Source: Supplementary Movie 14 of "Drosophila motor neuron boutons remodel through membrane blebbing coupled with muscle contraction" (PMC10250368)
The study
The authors image motor neuron terminals in dissected third-instar Drosophila larvae to study how new synaptic boutons form, and manipulate actin, myosin II and muscle contraction.

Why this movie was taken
It is a fluorescence recovery after photobleaching (FRAP) test of the actin drug Jasplakinolide (JAS), described as an actin stabiliser. Motor neuron terminals (segments A2/A3) express Lifeact-GFP, which reports F-actin; intensity is shown in a thermal colour scale (dark blue/purple low, red high). Three panels, left to right: HL3.1 saline, DMSO (vehicle control) and JAS (10 µM in the paper's drug treatments). The paper says image signal was scaled by multiplication to a similar range, so absolute brightness may not be comparable between panels. A circle in each panel marks the bleached region, a synaptic bouton (4 µm diameter in the methods). Bleaching used a 488 nm laser after five pre-bleach images; imaging was 1 frame per second for 300 s. The printed clock runs from 00:00 to 04:59 (min:s). No scale bar is visible in the frames supplied.

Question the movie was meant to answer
How does Lifeact-GFP signal in the circled bouton behave after photobleaching, and does it differ between the three treatments?

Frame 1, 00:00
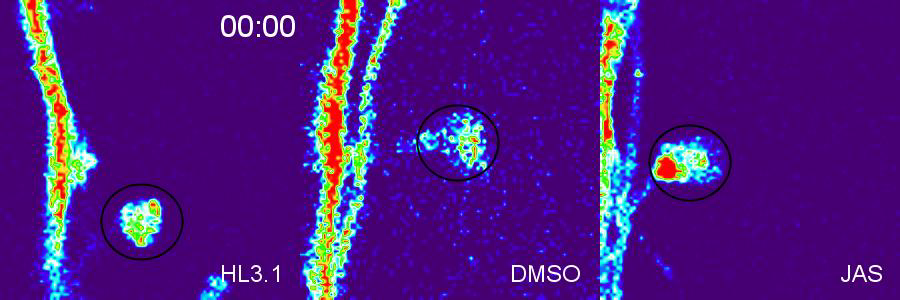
Motor neuron terminals on larval muscle are strings of boutons, swellings that release glutamate, joined to their parent branch by thin neurites. Inside each bouton, actin filaments normally assemble and disassemble continuously, supporting the membrane and allowing it to remodel as new boutons form. Lifeact-GFP binds these filaments reversibly, and some of it diffuses unbound. After bleaching, signal can therefore return by Lifeact exchange on existing filaments, by new filament assembly, or by supply through the neurite, whose narrow bore may slow it. Jasplakinolide stabilises filaments, so if turnover drives recovery, the treated bouton should recover less or more slowly; fast Lifeact exchange could mask that.

At 00:00 the boutons are still unbleached, since five baseline images come first. Lifeact-GFP is uneven in all three, showing that F-actin is concentrated in patches. The saline bouton holds several small foci, the DMSO bouton is dimmer and granular with a faint extension toward the neighbouring branch, and the JAS bouton has one intense focus on its branch-facing side. That focus could be a stabilised actin aggregate, but one bouton cannot show this, and scaling prevents comparing brightness between treatments. The adjacent long processes, probably axons or main terminal branches, are strongly labelled and offer an unbleached reference.

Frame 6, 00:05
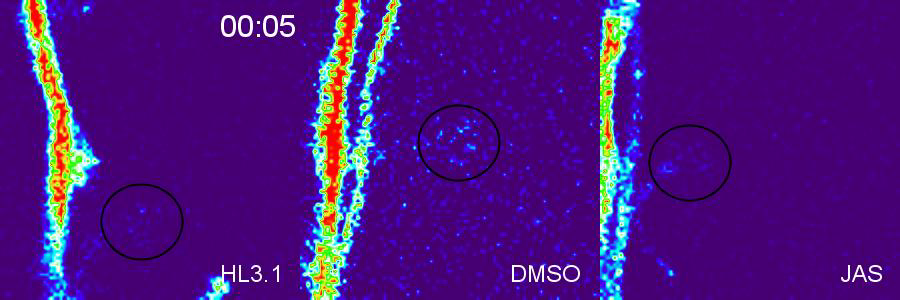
The boutons have just lost their fluorescent Lifeact-GFP, but probably not their actin: bleaching destroys GFP's fluorescence and should leave most filaments in place, now carrying dark Lifeact. For the five baseline seconds each bouton kept its overall pattern, including the intense JAS focus, so that F-actin patch persists for at least seconds. Between 00:04 and 00:05 all three fell to near background, while the adjacent branches stayed bright, so the loss is local bleaching rather than actin collapse or drift out of focus.

The DMSO bouton keeps scattered specks and the JAS bouton a trace where its focus was. These could be incomplete bleaching or exchange within the first second; DMSO's noisier, scaled signal makes its higher residue hard to interpret. Before the bleach, a faint neurite linked the DMSO bouton to its branch, and a similar strand approached the JAS bouton, marking probable routes for bright Lifeact-GFP to re-enter. Recovery has yet to be tested.

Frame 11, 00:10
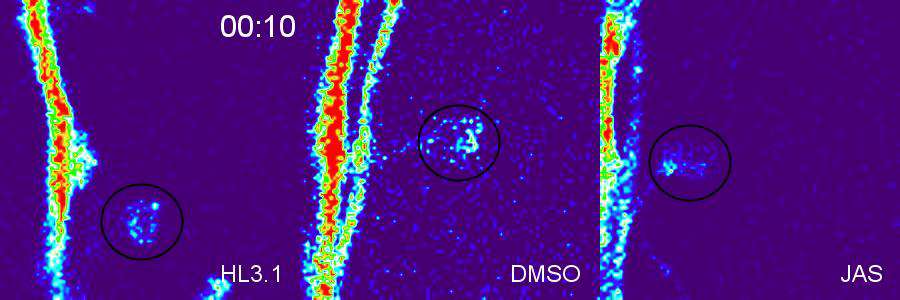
Bright Lifeact-GFP is already returning to all three boutons within five seconds, too early to need wholesale filament turnover. In the saline bouton a faint haze appears first and sharpens into small foci by 00:10, as expected if unbleached Lifeact diffuses in and then binds surviving filaments; reversible GFP dark states could contribute to so early a rise. The DMSO bouton brightens mainly from 00:08, over the bouton body that lies beyond its neck. The halves of that body nearer to and farther from the neck regain similar fractions of their prebleach signal, so probe seems to spread through the bouton within seconds and refill the F-actin pattern that was already there. Its faint neurite shows intermittent signal, a plausible supply route.

The JAS bouton recovers first where its intense focus lay, with weak signal elsewhere. This supports a persisting actin patch being relabelled, though the patch also lies nearest the probable entry. JAS does not block early recovery, but this bouton has regained only about 10% of its prebleach display level, against nearly 20% in the other two; five seconds is too short to call that a lasting difference.

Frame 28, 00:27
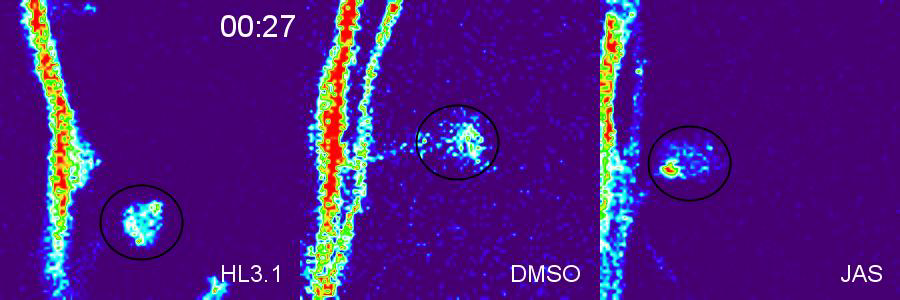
Bright Lifeact-GFP keeps entering all three boutons, but the JAS bouton now lags clearly. By 00:27 the saline and DMSO boutons have regained a little over 60% of their prebleach display level and the JAS bouton just under 40%; the first two passed half about 15 seconds after bleaching. The saline bouton's sparse foci fill into a nearly continuous patch by about 00:21, with the strongest spot at the corner facing away from the branch, where one stood before the bleach. The DMSO bouton refills its body beyond the neck, and its neurite stays visible as a beaded strand, strengthening the case for a supply route.

In the JAS bouton, the branch-facing focus is clear again by 00:13 and intense by 00:27, while the rest, which is not saturated, fills only weakly. The focus returning at its prebleach site suggests that the actin patch survived and binds incoming probe.

Lifeact recovers with a half-time of about 2 s in COS-7 cells (PMC5920084), so recovery over tens of seconds is probably limited partly by delivery through the narrow neurite. The JAS lag fits slower actin turnover, but also a more restrictive neck or more binding sites to fill, and one bouton cannot separate these.

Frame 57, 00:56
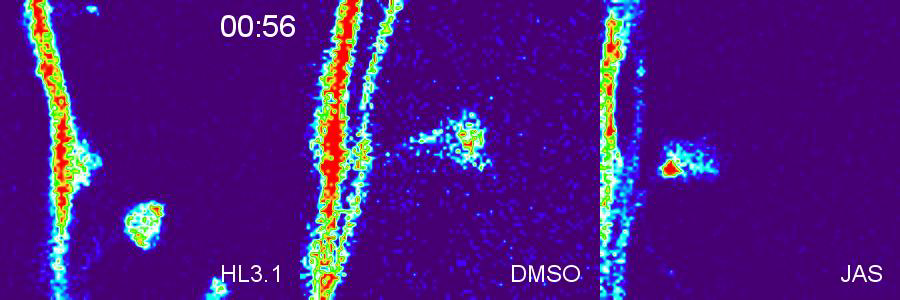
All three boutons keep regaining bright Lifeact-GFP, but more slowly, as expected once the fast early entry gives way to gradual exchange of bleached for unbleached probe through the parent branch. The lag under JAS persists: by 00:56 the saline and DMSO boutons are above 80% of their prebleach display level and the JAS bouton is just under 60%, having passed half at about 00:40. In the saline bouton, the corner focus facing away from the branch is strong by 00:32 and stays in place while the interior brightens; a second enrichment forms on the lower, branch-facing edge by 00:56. Before the bleach, foci likewise stood at that corner and toward the lower end, so probe is probably relabelling persistent F-actin sites, though their filaments could still be turning over.

The DMSO bouton's brighter clusters rearrange from frame to frame, much of which may be noise. Its neurite flickers in single frames but stays labelled along its length over successive frames, although transport along it is not resolved.

The JAS focus reaches the top of the colour scale, hiding gain at its centre, but its saturated area is still well under half that before the bleach. In mouse fibroblasts, Lifeact recovered almost instantly with or without jasplakinolide while GFP-actin recovery was nearly abolished (PMC5158027), so recovery here does not show that actin still turns over under JAS.

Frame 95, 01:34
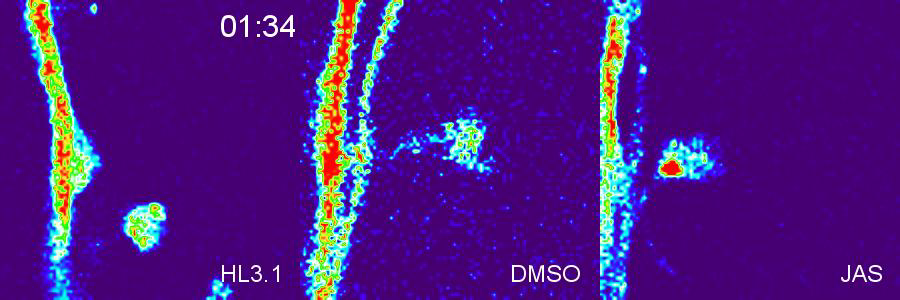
Recovery has slowed almost to a plateau in the saline and DMSO boutons, at nearly 90% of their prebleach display level, so the entry of bright Lifeact-GFP is probably nearing balance with its exit. The JAS bouton is not there yet: it stands near 70% and is still gaining. A plateau need not mean that all the bleached probe has been replaced, because Lifeact held on poorly accessible filaments would stay dark.

The saline bouton keeps its focus at the corner facing away from the branch, together with the enrichment along the lower, branch-facing edge, so both F-actin sites outlast many likely rounds of probe exchange. The DMSO bouton's clusters still reshuffle without net brightening. Its neurite stays detectable throughout, which strengthens the physical link to the branch, although its shifting beads are too noisy to show cargo or flow.

The JAS focus stays fixed and its saturated area has grown since 00:56, to rather more than half of its prebleach extent. The rest of that bouton also keeps filling, from about half to two thirds of its prebleach level. This part is unsaturated and lags the controls, so clipping does not explain the slow recovery. Slower turnover of stabilised filaments could produce it, but so could restricted supply through a thin neck.

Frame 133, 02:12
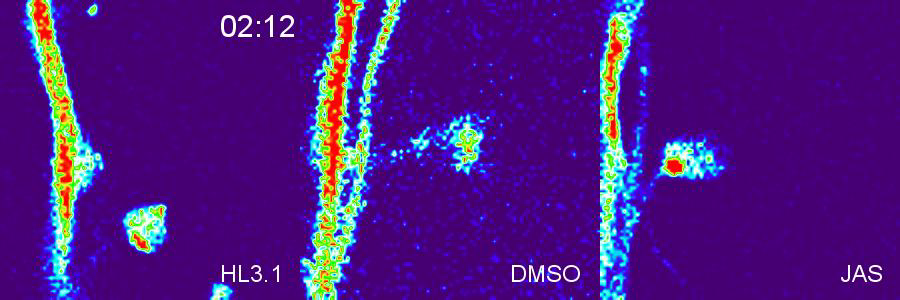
The saline bouton now shifts the balance between its two F-actin sites, while its overall recovery has little further to go. The enrichment already present on the lower, branch-facing edge strengthens from about 01:40 into an elongated band and persists through 02:12. The focus at the opposite corner weakens between about 01:42 and 02:00, then brightens again by 02:12. Because this contrast arises late, after probe has already filled the bouton, it probably reflects local filament assembly or rearrangement more than delayed probe entry, although a slight tilt or focus change could contribute as the tissue drifts. Both sites remain, which favours long-lived actin sites whose strength varies.

The JAS focus stays put and saturated, with the rest of the bouton much weaker, and the bouton as a whole rises only a little, to about three quarters of its prebleach display level. That is what slowly exchanging, stabilised filaments could show, but one bouton per treatment is suggestive only, and saturation could hide turnover. The DMSO bouton peaks briefly at 02:06 and falls back, within its usual flicker; its neurite remains detectable but patchy.

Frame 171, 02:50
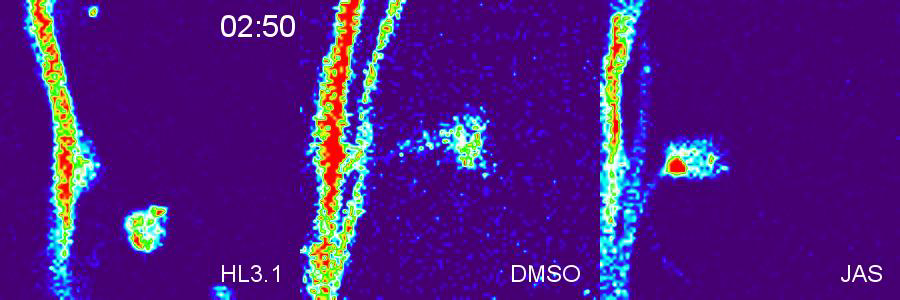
The saline and DMSO boutons stay on their plateau, with bright Lifeact-GFP entering and leaving in rough balance, while the JAS bouton still creeps upward, to nearly 80% of its prebleach display level. In the saline bouton, the band of F-actin on the lower, branch-facing edge holds through 02:50, varying from frame to frame without a lasting loss. The focus at the opposite corner regains its strength and at times forms a small projecting tip. Both sites held their places through the earlier shift in strength, so the bouton keeps stable actin-rich regions while their relative strength varies; tilt or focus drift is not excluded as a contributor.

The JAS focus keeps its position, and its saturated area edges upward. A smaller focus at the far end of that bouton, present before the bleach and faintly visible since about 01:10, is recovering at the same place. The bouton is therefore rebuilding its whole prebleach F-actin pattern, brightest nearest the probable entry. A stabilised actin network being slowly relabelled would behave this way, though saturation could conceal exchange within the main focus. The DMSO bouton and its patchy neurite show no lasting change.

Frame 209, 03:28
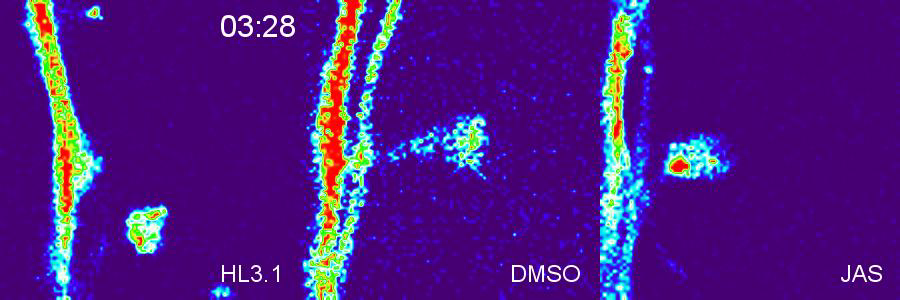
The saline and DMSO boutons remain on their plateau, with probe entry and loss near balance. The JAS bouton continues a slow late rise: since 01:34 its unsaturated part has gone from about two thirds to over three quarters of its prebleach level, and its far-end focus has regained roughly its prebleach brightness. Such a tail suggests that some binding sites are refilled slowly, through stabilised filaments, restricted supply, or both, although focus drift could add a little.

In the saline bouton, the patch on the lower, branch-facing edge persists, while the focus at the corner facing away from the branch stretches into a band along the upper edge by 03:28, without net gain. This fits continued small-scale actin remodelling, though flicker and slight focus changes contribute. The DMSO bouton's clusters reshuffle without a trend, and its neurite repeatedly tapers toward the branch, supporting a physical connection but not resolving transport.

The JAS focus stays at the same corner, its slight shrinkage in the frame at 03:28 no larger than its usual fluctuation around a growing average. A faint strand intermittently meets that corner, so the patch probably sits at the neurite's entry. Its early recovery may therefore reflect proximity to supply as well as dense, stabilised F-actin.

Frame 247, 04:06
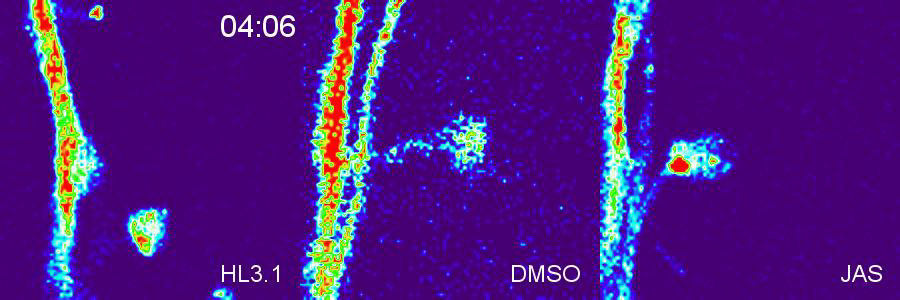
The saline and DMSO boutons stay on their recovery plateau, and the JAS bouton has risen to about three quarters or more of its prebleach display level, narrowing the gap. In the saline bouton, F-actin is again redistributed without net gain. The enrichment at the corner facing away from the branch and along the upper edge weakens from about 03:53 and is clearly reduced by 04:06, while the patch on the lower, branch-facing edge stays strong. Local disassembly at one long-lived site but not the other could do this, though a slight tilt of the bouton could also dim one corner.

The JAS focus regains the little size it had lost by 03:28 and stays at its corner, so that shrinkage was not disassembly. A faint strand meets this corner in most frames, running obliquely from the branch, which strengthens the idea that the patch sits at the neurite's entry. Stabilised filaments there and nearby probe supply remain hard to separate.

The DMSO neurite begins to brighten partway between bouton and branch from about 03:45 and reaches almost to its branch at 03:53 and 04:06, but its bouton shows no lasting change. More actin or more probe may be collecting there, or the neurite may be moving into focus.

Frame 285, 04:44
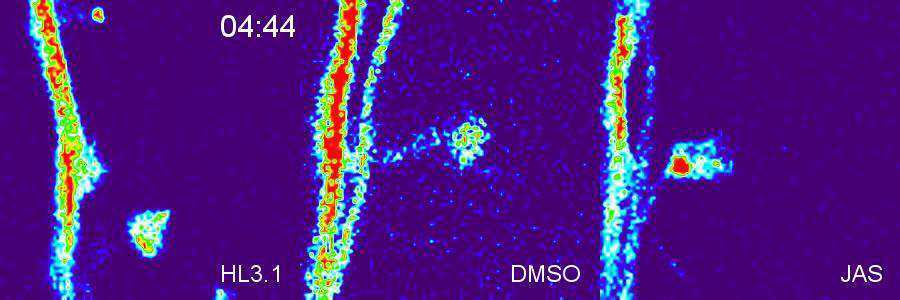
Probe supply and loss remain near balance in the DMSO bouton, and the JAS bouton has now almost stopped rising. The saline bouton dips slightly as its outline shrinks a little, which may be focus drift rather than actin loss, since its branch does not dim. Its patch on the lower, branch-facing edge remains strong through 04:44, so it marks a lasting F-actin enrichment. The corner facing away from the branch partly recovers and draws out into a small tip, most pointed at 04:44. A similar tip was present at 02:50, so this corner may be a recurrent site of cortical actin remodelling, though a slight tilt could contribute.

The JAS focus keeps its corner and approximate size, still smaller than before the bleach, as expected for stabilised filaments; saturation hides exchange at its centre. The DMSO neurite keeps brightening along its middle stretch, well above its level before 03:40, while the neck next to the bouton does not change. Local actin enrichment, accumulating probe or a shift into focus could each explain this. The neurite points to a labelled bridge between the two neighbouring processes, its probable origin. JAS shows no block of recovery, but recovery in this bouton has been clearly slower.

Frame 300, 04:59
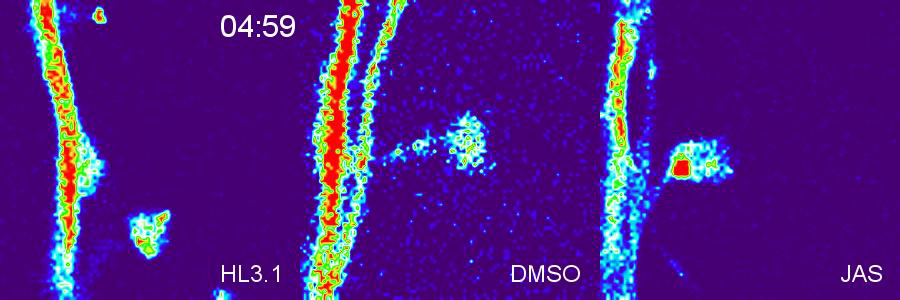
The recording ends with all three boutons well recovered, at roughly 80–90% of their prebleach display level, the JAS bouton having got there last. In the saline bouton, the small tip at the corner facing away from the branch persists and carries a bright spot by 04:56–04:59, while the lower-edge patch remains but weakens. Local F-actin enrichment at that corner is likely, though the spot is too brief to separate firmly from flicker. The middle of the DMSO neurite is now about twice as bright as during most of the movie, and still points to the labelled bridge between the two processes, which strengthens that bridge as its origin. The JAS focus keeps its place within the bouton.

Over the whole movie, the saline and DMSO boutons regained half their signal in about 15 seconds and most of it within a minute, whereas the JAS bouton needed about 35 seconds for half and kept rising for minutes. The JAS bouton rebuilt its prebleach pattern, and the saline bouton relabelled its two main F-actin sites, whose relative strength then varied. Slower recovery is what reduced turnover would predict, but Lifeact exchanges on stable filaments and a restrictive neck would also delay it. Comparing treatments requires curves from many boutons and a direct actin probe.

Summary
Motor neuron boutons contain F-actin that Lifeact-GFP binds reversibly, so a bleached bouton can regain signal by probe exchange, filament turnover or supply through its neurite. At 00:00 F-actin was patchy in all three boutons, with one intense focus under JAS. Bleaching between 00:04 and 00:05 removed nearly all the signal while the neighbouring branches stayed bright, so the probe was bleached and the actin probably stayed in place. Signal was returning by 00:10. By 00:27 the saline and DMSO boutons had regained over 60% of their prebleach display level and the JAS bouton under 40%. Saline and DMSO were near a plateau by about 01:34; JAS was still rising.

From then on, the saline bouton's two F-actin sites, a lower-edge patch and the corner facing away from the branch, stayed in place while their relative strength varied (02:12, 04:06), as remodelling would give, although tilt or focus drift could contribute. The DMSO clusters flickered without a lasting trend. The JAS bouton rebuilt its prebleach pattern, main focus and far-end spot, consistent with long-lived actin being relabelled.

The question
Lifeact-GFP recovered substantially in the circled bouton under all three treatments, to roughly 80–90% of the prebleach display level, but more slowly under JAS: half-recovery took about 35 s, against about 15 s in saline and DMSO. Compare 00:00, 00:05, 00:27, 00:56 and 04:59. DMSO resembles saline, so the vehicle does not explain the lag. The part of the JAS bouton away from its saturated focus lags too, so clipping does not explain it. The direction fits stabilised actin, but the cause is not shown: each treatment has one bouton, the colour scale is uncalibrated, and neck geometry or the number of binding sites could also slow refilling. In fibroblasts, Lifeact recovery was almost instantaneous with or without jasplakinolide, while GFP-actin recovery was nearly abolished (PMC5158027). Rates and mobile fractions need normalised curves from many boutons.

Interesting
1. The JAS focus returns at the branch-facing corner where a faint strand enters (00:00, 00:27, 04:59), and this side refills before the rest of the bouton. JAS may stabilise an actin patch at the bouton neck, or the patch may predate the drug; supply from the neck could set the order of refilling. I am confident of the position and order, not the cause. Imaging boutons before and after JAS, and bleaching GFP-actin, would test this. In the study's companion movie of one bouton carrying both probes, Lifeact-Ruby regained half its signal in about 18 s and Actin5C-GFP in about 50 s, so Lifeact alone understates how slowly actin is replaced.

2. The saline bouton looks isolated in most single frames, yet a very faint strand runs from its branch-facing side toward the branch when many frames are combined (a hint is visible at 01:16). An F-actin-poor neck probably supplies its probe. Confidence is moderate to good. A membrane marker, z-stacks and bleaching the strand repeatedly would test it.

3. The middle of the DMSO neurite roughly doubles in brightness from about 03:45 to 04:59, after staying near its prebleach level, while the bouton and its neck hardly change. This could mean local actin enrichment, accumulating probe or movement into focus. I am fairly confident of the rise, not its cause. Longer imaging with a volume marker, with and without bleaching or DMSO, would help.

